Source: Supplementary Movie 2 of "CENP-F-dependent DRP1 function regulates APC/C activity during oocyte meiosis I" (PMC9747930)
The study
The authors ask whether DRP1, a protein best known for its part in mitochondrial fission, has a role in the meiotic cell cycle of mouse oocytes. They remove or overexpress it and follow meiosis I.

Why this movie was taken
It is the DRP1-depletion half of a pair; the matching control (Movie 1) received TRIM21 + IgG. Here a living mouse oocyte was injected with Trim21 mRNA plus an anti-DRP1 antibody (Trim-Away, which degrades the protein the antibody binds) and with eGFP-cyclinB1 mRNA. Green is eGFP-cyclin B1, so brightness reports the amount of this introduced reporter, not endogenous cyclin B1. No DNA or spindle marker is shown. Single panel, one oocyte, confocal live imaging. The printed clock is h:m after nuclear envelope breakdown, 00:00 to 12:30; about 26 distinct images, so roughly one every 30 min (inferred). No scale bar in the frames. The exact time of the Trim-Away injection for this movie is not stated.

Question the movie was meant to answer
How does the eGFP-cyclin B1 signal behave over time after nuclear envelope breakdown in an oocyte in which DRP1 is targeted for removal?

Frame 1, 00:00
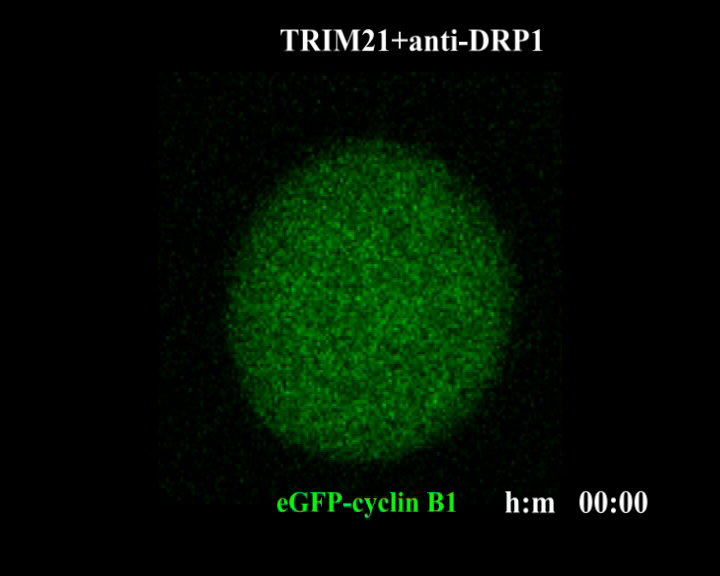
This mouse oocyte has just left its long prophase arrest and is entering meiosis I. In work on such oocytes, cyclin B1 binds and activates CDK1, which breaks down the nuclear envelope and drives spindle assembly. Cyclin B1 then builds up for several hours as synthesis outpaces destruction. Once the chromosomes are attached and the spindle checkpoint relaxes, APC/C ubiquitinates cyclin B1 for the proteasome; CDK1 activity falls and, with separase released, the homologues separate and the first polar body is extruded. The eGFP-cyclin B1 made from injected mRNA reads out this balance of translation and APC/C-driven destruction. Here TRIM21 and the anti-DRP1 antibody should send DRP1 to the proteasome, testing whether that balance needs DRP1; the frame does not show how much DRP1 remains.

At time zero the oocyte already holds a modest pool of reporter, spread fairly evenly through the cytoplasm, with only grainy detector noise at this dim level. No nucleus stands out as a brighter or darker compartment, which fits an envelope that has just broken down, although this optical plane could also miss it. The oocyte is a single rounded cell with no polar body visible. Whether the reporter is rising or falling cannot be told from one frame.

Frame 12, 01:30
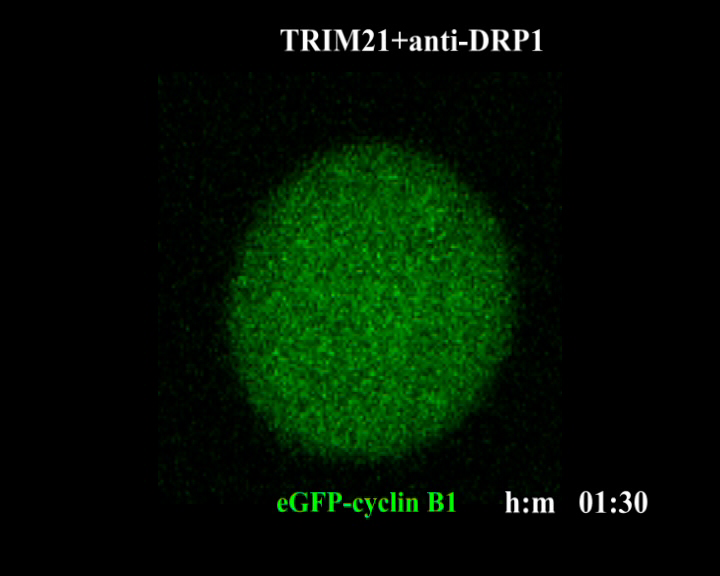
The oocyte is accumulating its cyclin B1 reporter: cytoplasmic signal at 01:30 is about 15% above its level at nuclear envelope breakdown, and each half-hour image is a little brighter than the one before. A rise that small is hard to see against the grain of any single image, but its steadiness makes it real. Translation of the injected mRNA is therefore probably outpacing destruction. That fits early prometaphase I in mouse oocytes, when microtubules are still organising around the chromosomes and APC/C activity toward cyclin B1 is low, which lets CDK1 activity climb slowly. Slow maturation of newly made eGFP could also add to a late, gradual rise.

The reporter stays diffuse, with no local enrichment that would mark a spindle, and the oocyte remains a single rounded cell. Targeting DRP1 has therefore not prevented the reporter from building up through this early phase, but a possible effect on APC/C-driven destruction cannot be judged until hours later, when that fall is normally expected.

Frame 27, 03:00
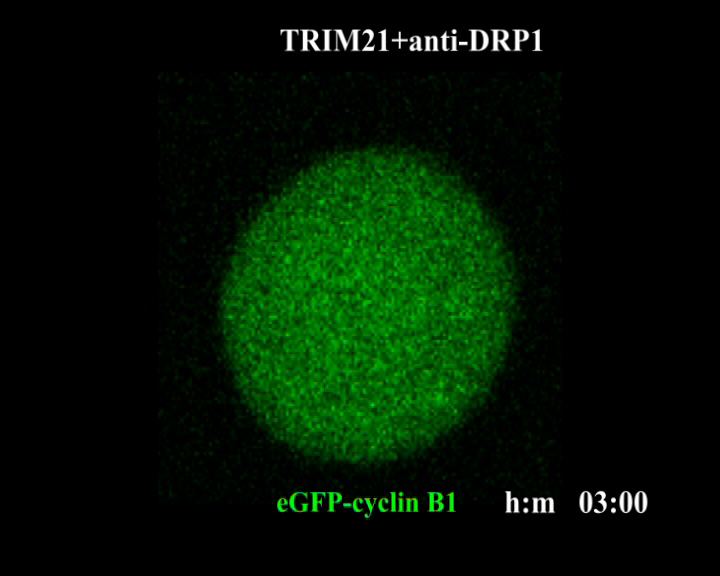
The oocyte keeps gaining cyclin B1 reporter at a steady pace. Cytoplasmic signal at 03:00 is about 12% above that at 01:30 and nearly 30% above its starting level, and every half-hour step between runs in the same direction. Synthesis is therefore probably still outpacing destruction, although ongoing eGFP maturation or a small focus change could contribute to a rise this gradual.

In normal mouse oocytes at about this stage, microtubules are arranging into a bipolar spindle while many kinetochores still lack stable attachments. Checkpoint signalling then restrains APC/C, and rising cyclin B1-CDK1 activity helps bring about those attachments. This oocyte's reporter behaves as expected for that period, but its spindle and checkpoint are not visible here. The reporter remains diffuse and the cell undivided, so DRP1 targeting has not blocked reporter build-up; whether the later fall occurs on schedule remains open.

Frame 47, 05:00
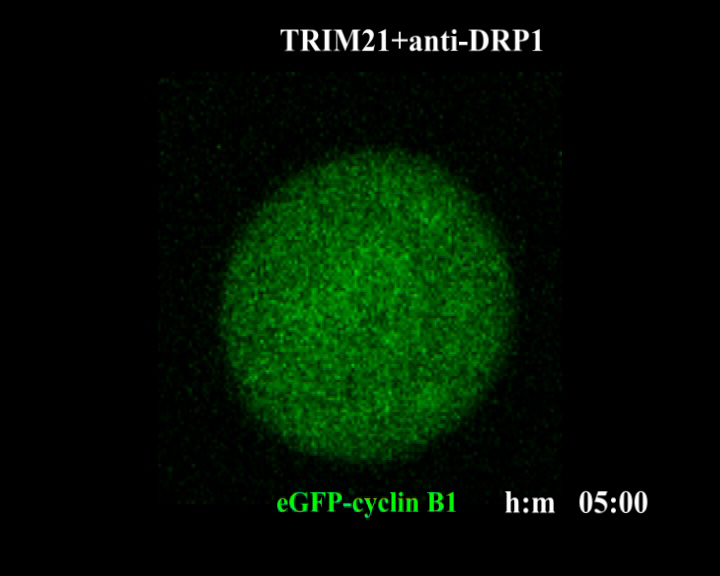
The oocyte's cyclin B1 reporter has peaked and turned down. Its cytoplasmic signal goes on rising to 04:00, to about 40% above its starting level, slips by about 4% at 04:30 and then drops by a further 15% or so at 05:00, ending about a tenth below the 03:00 level. An accelerating fall after hours of steady rise makes net destruction much more likely than noise, although weakening translation of the injected mRNA or a focus shift could add to it.

If it is destruction, APC/C is gaining on synthesis. In other mouse oocyte work this can begin before full checkpoint release, because cyclin B1 in excess of CDK1 is degraded first (PMC6416240); loss of the reporter therefore need not mean CDK1 activity has fallen. More reporter remains than at the start, and the oocyte is undivided with no polar body. The reporter is slightly stronger toward the cell centre, possibly from spindle association, but too weakly to assign without a spindle marker. Whether the decline runs on to the low level expected before anaphase I is the test of DRP1 targeting.

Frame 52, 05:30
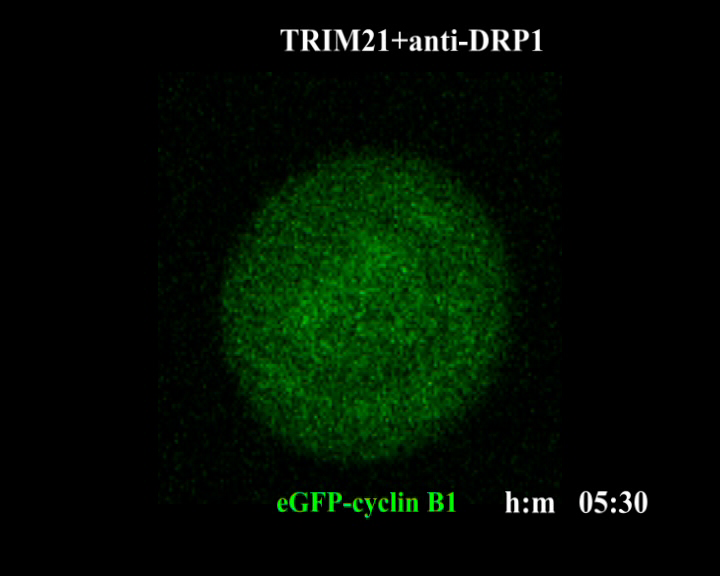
The oocyte is now losing cyclin B1 reporter faster: its cytoplasm dims by about a quarter in this half hour, by more than in either of the two earlier steps down, and falls below its level at nuclear envelope breakdown. Bleaching at a steady imaging rate should not accelerate like this, and the oocyte's nearly unchanged outline argues against a large focus shift, so destruction outpacing synthesis is now the better reading. APC/C-driven proteolysis is the likely cause, with weakening translation a possible contributor. At about this time in normal mouse oocytes, kinetochore attachments are stabilising and checkpoint restraint is easing, so DRP1 targeting has apparently not prevented destruction from starting.

As the surrounding cytoplasm dims, a faint, elongated central zone keeps more reporter. Cyclin B1 is known to associate with the meiotic spindle, but this zone need not be one: oocytes of the same study held in nocodazole, which should remove spindle microtubules, also keep brighter reporter zones inside the cell. The oocyte remains undivided, and much reporter persists; whether the fall continues far enough for anaphase is still open.

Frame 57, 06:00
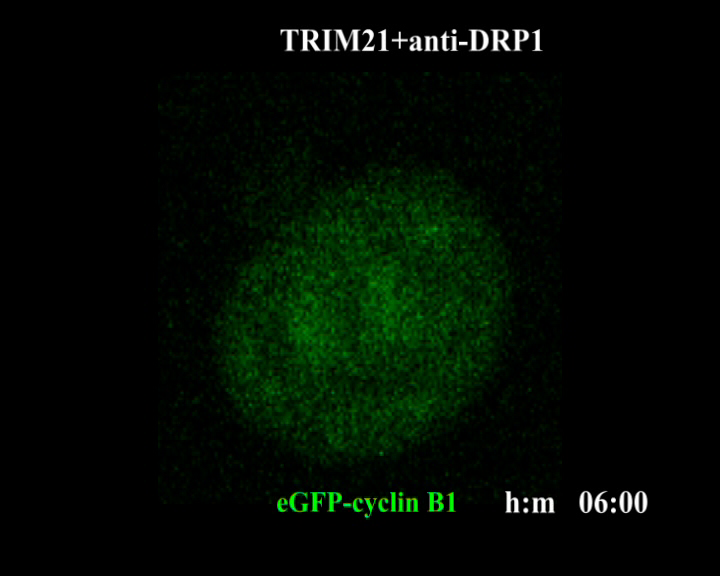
The oocyte loses cyclin B1 reporter as steeply as in the half hour before and is probably dividing, extruding its first polar body. Its cytoplasm dims by roughly another 30%, to well under half of its 04:00 peak, as expected if APC/C is now destroying cyclin B1 with little checkpoint restraint. At the same time the oocyte's rounded margin flattens on one side, and a separate, very faint patch of reporter lies just outside it. This is probably polar body cytoplasm partly out of the plane, although cortical deformation or a focus shift could look similar in so dim a cell.

If so, CDK1 activity has fallen far enough for cytokinesis to begin, and DRP1 targeting has not blocked exit from meiosis I. Six hours is early: in other mouse oocyte work anaphase and polar body extrusion follow 7 to 9 hours after envelope breakdown (PMC6168559), and the matching control oocyte is still round at 06:00 with its reporter only just past its peak. One oocyte of each kind cannot show that DRP1 loss is the cause.

The central reporter now forms two patches side by side in the middle of the cell, away from the flattened side and not pointing toward it, whereas a dividing spindle should reach the cortex under the polar body.

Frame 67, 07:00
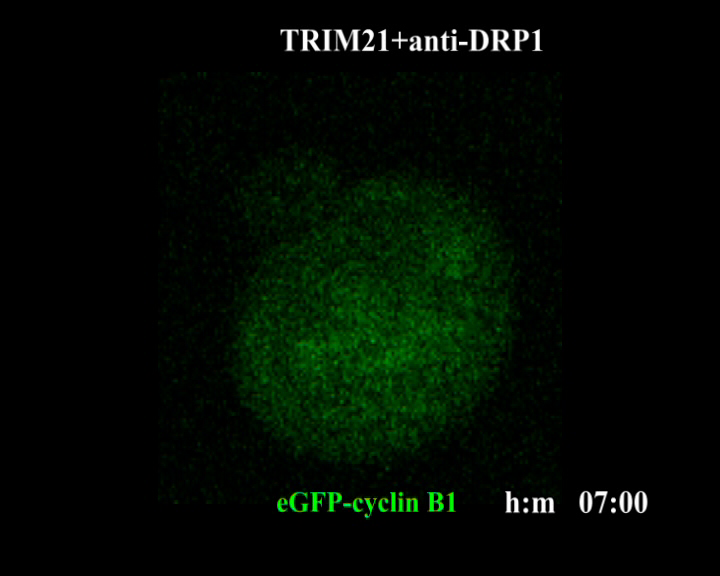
The oocyte has now almost certainly extruded its first polar body, and net cyclin B1 destruction has come to an end. The faint patch beside the flattened margin persists and by 07:00 is a rounded lobe set off from the oocyte by a notch, so a passing focus shift or cortical ripple is now unlikely. The lobe is dimmer than the oocyte, partly perhaps because it lies partly out of the plane.

Reporter slips a little further to a floor at 06:30, about 40% of its 04:00 peak, and by 07:00 is a few per cent higher. The steep fall therefore came just before and during division, as expected if APC/C lowers CDK1 activity to allow anaphase and cytokinesis. Translation is probably beginning to overtake the remaining destruction.

The central patches rearrange and blur within each half hour and stay deep in the oocyte, so they are probably not a spindle. They are not a mark of DRP1 loss either: control oocytes keep a brighter, more compact central mass of reporter at the same stage. What holds reporter there is unknown. Targeting DRP1 has not blocked meiosis I exit here.

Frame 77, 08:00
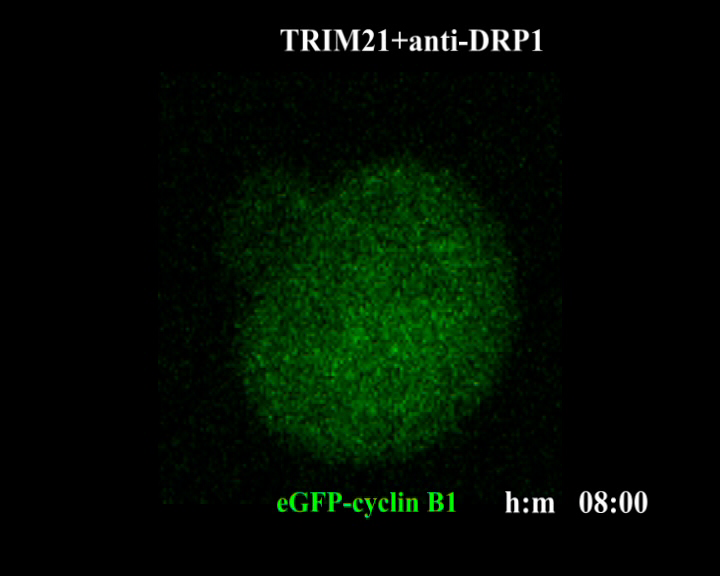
The oocyte is now regaining cyclin B1 reporter, as expected of a cell moving from meiosis I into meiosis II. Its cytoplasm brightens by nearly a fifth in each half hour, so that by 08:00 it is about 40% above its 07:00 level, and translation of the injected mRNA is probably outpacing destruction again. In normal mouse oocytes, APC/C activity toward cyclin B1 drops after the first division, partly through EMI2, and renewed cyclin B1-CDK1 activity builds the second spindle without an intervening S phase. The same is probably happening here, though neither EMI2 nor a spindle is visible.

The polar body remains as a rounded lobe behind a distinct notch, so the division appears to be holding. The lobe brightens too, to nearly twice its 07:00 signal, either because it inherited mRNA and also makes reporter, or because it has moved further into the plane; a focus change could therefore add to the oocyte's rise. The reporter recovers soon after division, so DRP1 targeting has not left destruction running unchecked.

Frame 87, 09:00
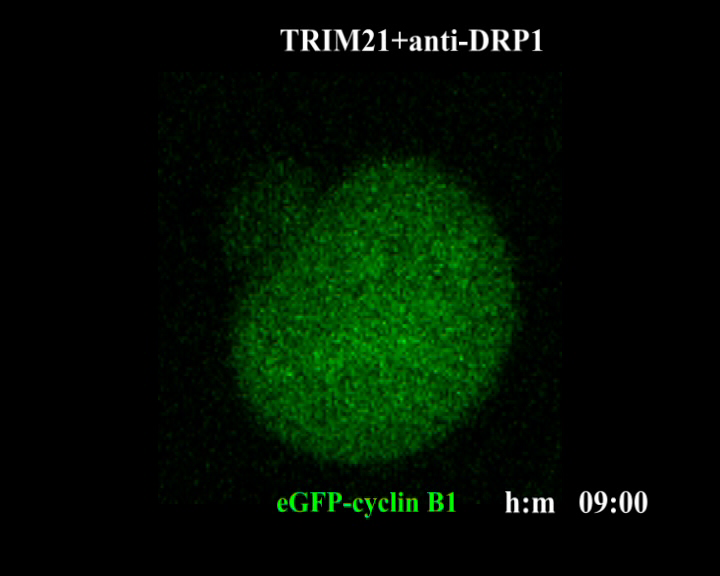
The oocyte keeps rebuilding its cyclin B1 reporter, brightening by about 15% at 08:30 and again at 09:00, when it passes its level at nuclear envelope breakdown. The rise has now lasted through several successive images, so renewed net synthesis is a firmer reading than at 08:00. In normal oocytes this recovery restores CDK1 activity and carries the cell toward metaphase II, but reporter level alone cannot show that either has happened here.

The polar body brightens along with the oocyte at 08:30, then stops gaining at 09:00 while the oocyte goes on. It stays only about a quarter to a third as bright, and the boundary between them becomes clearer. A general shift in detection should have moved both together at every step, so the divergence at 09:00 favours a real rise in the oocyte, although a tilt or focus change could still contribute. The persistent difference also suggests that little reporter passes between the two cells, as expected once cytokinesis is complete or nearly so. The polar body may make some reporter of its own at first, then translate less mRNA or destroy more cyclin B1. No spindle-like enrichment stands out in the oocyte.

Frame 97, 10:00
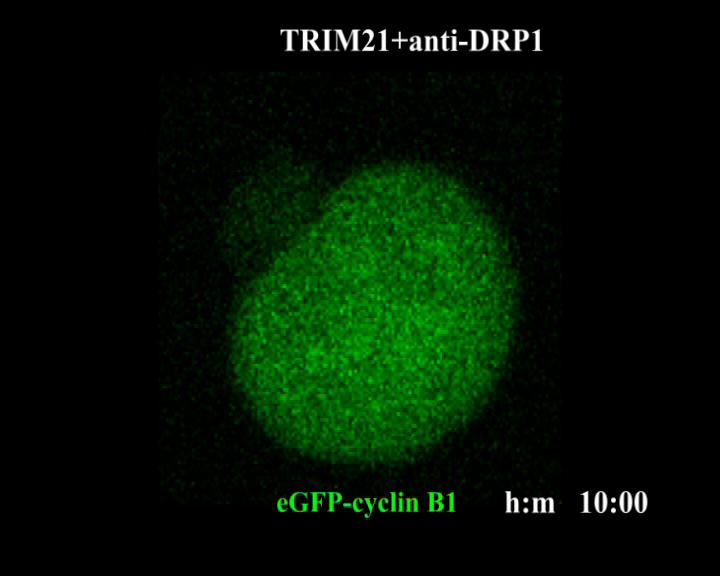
The oocyte is still building up cyclin B1 reporter, though the gain is starting to slacken: its cytoplasm brightens by about 14% by 09:30 and by only about 7% more by 10:00, across most of the cell. Synthesis therefore continues to exceed destruction, by a narrowing margin. In normal oocytes arrested at metaphase II, EMI2 restrains APC/C without silencing it, so cyclin B1 settles where slow turnover matches translation. This oocyte has not yet reached such a balance, at least for a reporter made from injected mRNA, and its meiotic stage remains unseen.

The polar body stays faint, with no lasting change, while the oocyte brightens by a fifth. This further favours a real rise in the oocyte and two separate cytoplasms, although the polar body drifting out of the plane could hide a gain of its own. The oocyte's brighter zones remain broad and diffuse, unlike a compact spindle. With DRP1 targeted, the oocyte can still sustain reporter re-accumulation for hours after division.

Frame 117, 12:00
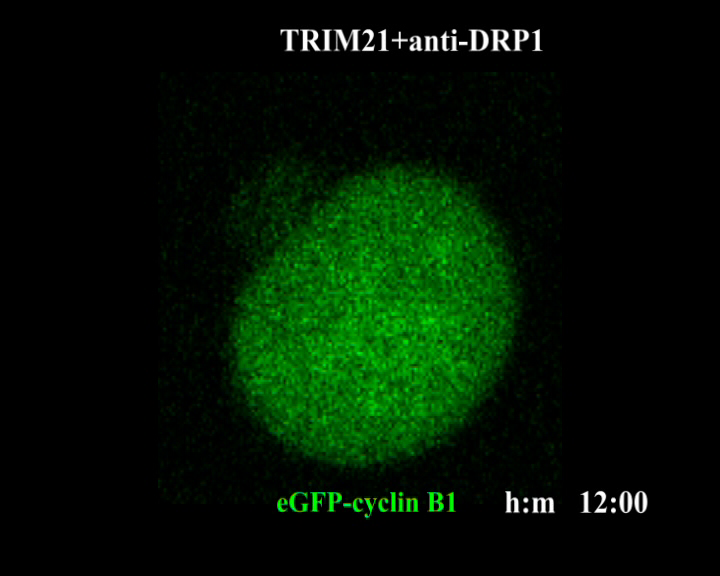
The oocyte's rebuilding of cyclin B1 reporter has slowed further, and the cell may be nearing a balance between synthesis and destruction. Over these two hours its cytoplasm brightens by less than a tenth, about half of that by 10:30 and the rest in steps of one or two per cent, whereas the recovery after division was plainer. By 12:00 the reporter is back at the level it had at its first peak, at 04:00. EMI2-restrained APC/C turnover matching translation would flatten the curve like this, as in normal metaphase II arrest, but fading of the injected mRNA or bleaching offsetting new synthesis could do so too.

No second fall begins, so nothing here suggests that the oocyte is activating and leaving meiosis II. The polar body stays faint and in place beside the flattened margin, which supports a completed division. Broad brighter zones persist in the oocyte, but none is compact enough to call a spindle, so arrest at metaphase II remains an inference. After DRP1 targeting, the oocyte can hold its reporter high for hours after dividing.

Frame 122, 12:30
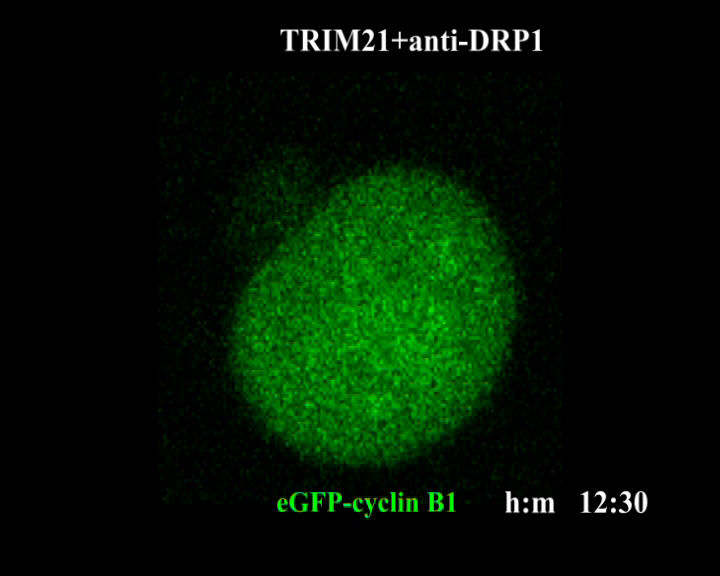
The oocyte holds its cyclin B1 reporter steady through this last half hour: any change in the cytoplasm is within the noise, and the polar body stays faint beside the flattened margin. This extends the plateau suspected at 12:00 and fits synthesis roughly matching slow APC/C turnover, as in metaphase II arrest, although one more interval cannot exclude fading mRNA or bleaching, and no spindle is visible to confirm the stage.

Over the whole movie, this oocyte built up reporter by about 40% to a peak at 04:00, lost some 60% of it by 06:30 as it almost certainly divided, and then rebuilt it to the earlier peak level. DRP1 targeting therefore did not prevent cyclin B1 destruction, polar body extrusion or re-accumulation here. In the matching control oocyte the peak comes about an hour later, and the polar body about two hours later, so this oocyte runs early. That would fit weakened checkpoint restraint of APC/C, but one oocyte of each kind, with remaining DRP1 unmeasured, does not prove the cause.

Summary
Cyclin B1 activates CDK1 to drive meiosis I. Its level reflects translation against destruction by APC/C and the proteasome, which the spindle checkpoint restrains until chromosomes are attached. From nuclear envelope breakdown to 04:00 this oocyte gained reporter steadily, by about 40%, so synthesis probably outpaced destruction. The level slipped at 04:30, fell steeply from 05:00 to 06:00 and reached its floor, about 40% of the peak, at 06:30. A faint lobe beside a flattened margin appeared by 06:00 and was notched off by 07:00, almost certainly the first polar body. Falling CDK1 activity would allow this division, although the movie measures neither CDK1 activity nor chromosomes. Reporter never vanished. It rose again from 07:00, as expected when APC/C activity drops and the cell enters meiosis II, slowed from 10:00 and levelled at its earlier peak by 12:00 to 12:30. That fits metaphase II arrest, but without a spindle marker the stage is inferred.

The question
The movie answers the descriptive question clearly: with DRP1 targeted, eGFP-cyclin B1 rose, fell steeply and then recovered. Of the frames above, 03:00 shows it rising, 05:30 falling, 07:00 low beside the polar body, and 09:00 and 12:30 its return. DRP1 targeting therefore did not block destruction or division in this oocyte. Against the matching control (Movie 1) it runs early: the control gains about 60%, peaks around 05:00, bottoms out around 07:30 to 08:00 and shows its polar body at about 08:00 to 08:30. Other mouse oocytes divide 7 to 9 hours after envelope breakdown (PMC6168559). In nocodazole, which should keep the checkpoint active, the study's control oocyte goes on accumulating reporter while the DRP1-targeted one starts losing it after about 08:00 to 09:00. Together these suggest that DRP1 normally helps hold APC/C back. They remain single example oocytes; remaining DRP1 is unmeasured, and the reporter is not endogenous cyclin B1.

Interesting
First, the polar body stays dim while the oocyte recovers (09:00, 12:30). It brightened until 08:30, then stopped, at about a fifth to a third of the oocyte's signal. It may translate less reporter or keep destroying it. Control polar bodies are dim too, so this is probably not an effect of DRP1 loss. I am moderately sure of the difference, but the polar body may lie partly out of plane. Z-stacks, a co-injected stable fluorescent protein and proteasome inhibition would test this.

Second, the first rise is short and small, ending at 04:00 about 40% up, against about 60% by 05:00 to 05:30 in two control oocytes. Early APC/C activity might have cut it short, although the amount of injected mRNA could differ. I am fairly sure of the timing, not of the cause. More oocytes, a destruction-resistant reporter and checkpoint or APC/C inhibition would separate these.

Third, the reporter looks patchy when low (07:00), but the two controls keep a brighter, compact central mass at that stage. Patchiness is therefore not a sign of DRP1 loss; what may differ is how little reporter this oocyte retains centrally. Oocyte-specific DRP1 loss is reported to cause multi-organelle aggregation (cited in PMC7409671), so a change in organelle layout is one guess, and a different focal plane another. My confidence is low. Imaging mitochondria, endoplasmic reticulum and spindle alongside the reporter, with DRP1 rescue, would test it.

